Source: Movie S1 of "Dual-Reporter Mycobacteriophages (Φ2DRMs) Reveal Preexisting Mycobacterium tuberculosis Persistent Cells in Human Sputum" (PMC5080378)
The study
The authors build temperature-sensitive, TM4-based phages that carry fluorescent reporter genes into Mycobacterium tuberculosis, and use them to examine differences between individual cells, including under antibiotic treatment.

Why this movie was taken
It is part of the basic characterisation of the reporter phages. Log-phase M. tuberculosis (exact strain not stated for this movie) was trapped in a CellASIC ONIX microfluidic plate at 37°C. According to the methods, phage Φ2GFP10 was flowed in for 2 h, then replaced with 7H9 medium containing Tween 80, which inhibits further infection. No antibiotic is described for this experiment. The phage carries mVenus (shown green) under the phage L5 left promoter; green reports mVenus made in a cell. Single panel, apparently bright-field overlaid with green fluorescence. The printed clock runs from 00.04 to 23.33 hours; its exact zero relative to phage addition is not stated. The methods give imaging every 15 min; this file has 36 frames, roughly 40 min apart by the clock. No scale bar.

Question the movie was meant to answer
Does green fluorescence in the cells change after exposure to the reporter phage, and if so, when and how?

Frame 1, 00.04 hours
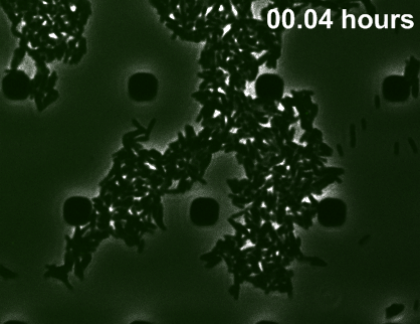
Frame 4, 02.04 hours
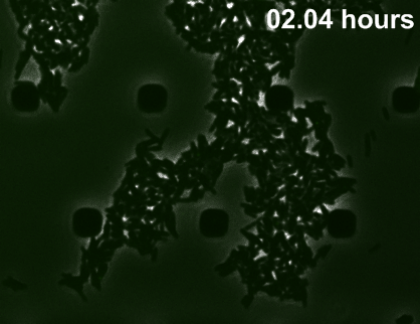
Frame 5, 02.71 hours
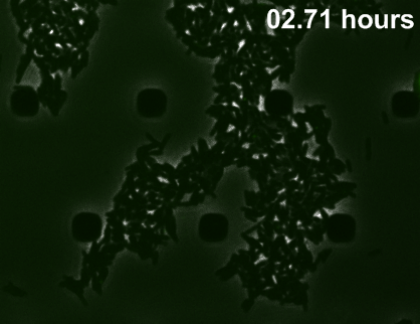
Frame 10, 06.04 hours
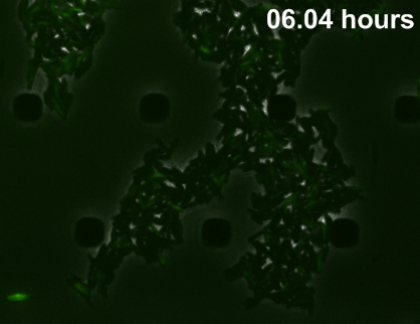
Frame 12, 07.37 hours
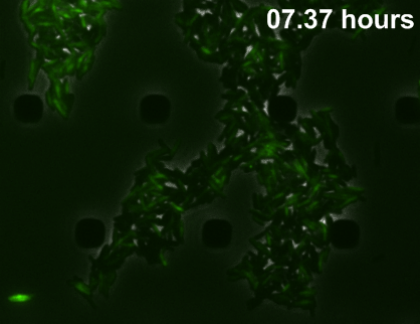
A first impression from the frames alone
Bacteria make abundant mVenus for many hours while their clumps show no measurable growth. Frames: nearly every rod goes from dark to strongly expressing, yet the outlines, the bay around the pillar and the spacing of internal landmarks hardly change over 23 h. Gaps inside the clumps can still be picked out at 20.66 h, so cells did not clearly fill them instead of spreading outward. Established: uninfected H37Rv on agar doubles in about 23 h (PMC7263823), and several TM4 proteins are toxic in M. smegmatis (PMC10269906). Inference: transcription and translation stay active while biomass growth is stopped or strongly slowed. Phage host-takeover without lysis is one explanation. Chamber or light stress, nutrient limitation, growth out of the plane and an already arrested inoculum are others. Expansion is absent even before most cells light up, so reporter cost alone is not an obvious cause, although the first few hours are too short to measure growth well.

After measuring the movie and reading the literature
TB bacteria glow but their clump stays put
Over 23 hours in a flow chamber, one large clump of tuberculosis bacteria infected with a reporter phage turns almost entirely fluorescent without spreading, but with no uninfected control, and with two nearby rods that neither light up nor lengthen, the movie cannot say whether the phage is the cause.

The decisive test, uninfected cells in the same chamber, does not exist for this movie, so the cause stays open. What can be seen is narrower than "bacteria stop growing": in one large clump, fluorescence rises while the clump does not spread.

The bright-field image survives in the blue channel, and the chamber pillars give a fixed frame. Relative to them, 174 overlapping patches show no expansion: area factor 0.987 at 6 h and 0.971 at 23 h. The clump slides about 11 px and tightens. Imposed growth of 5, 20 and 50% was recovered, so the null result is informative for the outline. At the doubling time of uninfected H37Rv on agar, 22.9 h (PMC7263823), cell area should have about doubled, which a single layer could not hide inside this outline.

Some measurements point the other way. Gap area fell 28% and dark-cell area rose about 20% for a time. Isolated rods show a similar apparent gain without lengthening, so changing focus and brightness can explain it, but gap filling up to about 20% is not excluded. The left arm's contraction could mask some growth, and upward growth was not imaged.

Meanwhile green rises from about 6 h to at least 17 h and covers nearly all of the right arm. The last hours are clipped by the display. Continued protein synthesis with little or no in-plane growth is therefore well supported for this clump.

Why is untested. Stasis precedes green, which argues against the burden of making mVenus, though frame 1 may already follow phage addition. Two isolated rods that never become green changed length by only 3 and 5%. Two rods are a weak control: they may be dead, or infected without expressing. Handling, medium, light or the chamber could each stop growth; the strain is not stated, and an auxotroph used by this group needs pantothenate that the chase medium is not said to contain.

A phage effect is nearly as likely. Some TM4 proteins inhibit mycobacterial growth (PMC10269906), and this backbone does not lyse hosts at 37°C (PMC2654538). Against permanent arrest, sorted infected cells formed colonies before isoniazid.

Movie S2 also shows no expansion, but isoniazid is present. The source paper plots fluorescence and, in what I read, never mentions growth; Fig 2b shows little change in outline. I found no paper reporting this, but the papers describing the phage were not available to me.

Verdict: a real observation in one clump, unreported in the source, with an ordinary cause about as likely as a phage effect. Infected and uninfected chambers side by side, with rod lengths followed for 48 h, would settle it.

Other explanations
(a) Phage-imposed growth arrest without lysis, about 0.4. For: nearly all clump pixels become green; single TM4 genes inhibit growth, gp85 moderately in M. tuberculosis (PMC10269906). Against: no control; 2 of 2 dark rods also static; sorted infected cells formed colonies before INH (Fig 5c), with no plating efficiency given, so arrest is not permanent in all cells.
(b) Reporter burden alone, about 0.03. Against: no expansion in the first 6 h, before green.
(c) Growth hidden upward, in gaps or by compaction, about 0.1. For: gap area falls 28%, the left arm contracts to 0.895, no z-stack. Against: doubling 15.8k px of cells cannot fit a 25.4k px outline in one layer, and 7.1k px of gaps remain.
(d) Missing supplement. Lysates got pantothenate when the auxotroph mc2 6230 was infected; the chase is described only as 7H9 with Tween, and the strain is not stated. Counted within the leading explanation; untested.
(e) Drift or repeated frames: excluded.

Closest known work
Nearest: PMC10269906 (opened): single TM4 genes inhibit growth, mainly M. smegmatis; gp85 moderate in M. tuberculosis, gp43 and gp76 not significant there. Same: TM4 products and slowed growth. Differs: overexpressed single genes, no infection. Left as new: absent clump expansion during infection by a whole non-lytic TM4 reporter phage, in one clump, cause unknown.
PMC7263823 (opened): uninfected H37Rv microcolonies on agar, doubling 22.9 h, median lag 0 h; no phage, no flow chamber.
PMC2654538 (opened): TM4 backbone phAE87 does not form plaques or lyse hosts at 37°C; no growth measurement in passages read.
PMC4911409 (opened): same phage in a drug assay, fixed after 16 h; no growth of infected cells in passages read.
PMC6041418 (opened): fluorophage signal marks metabolically active cells.
PMC10066036 (opened): phage infection of M. smegmatis in CellASIC; no TM4 arrest in passages read.
PMC13484751 (opened): only a short record available; my terms did not match.

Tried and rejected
Thresholded dark area as a growth measure: rejected, because isolated rods gain about a third in area without lengthening. Bottom-left bright rod as a growing cell: not usable, cut by the field edge. A third dark rod, counted in my first draft: dropped, because it is cut by the crop. Movie S2 as a control: rejected, isoniazid. Late green plateau as end of synthesis: not usable, 40% of pixels clipped. My searches found no report of growth arrest by temperature-sensitive TM4 at 37°C; they cover titles and abstracts of open papers only. Jain 2012 (ref 27) and Carriere 1997, which describe the phage and its conditional parent, were not found and are unread, so prior description cannot be ruled out.

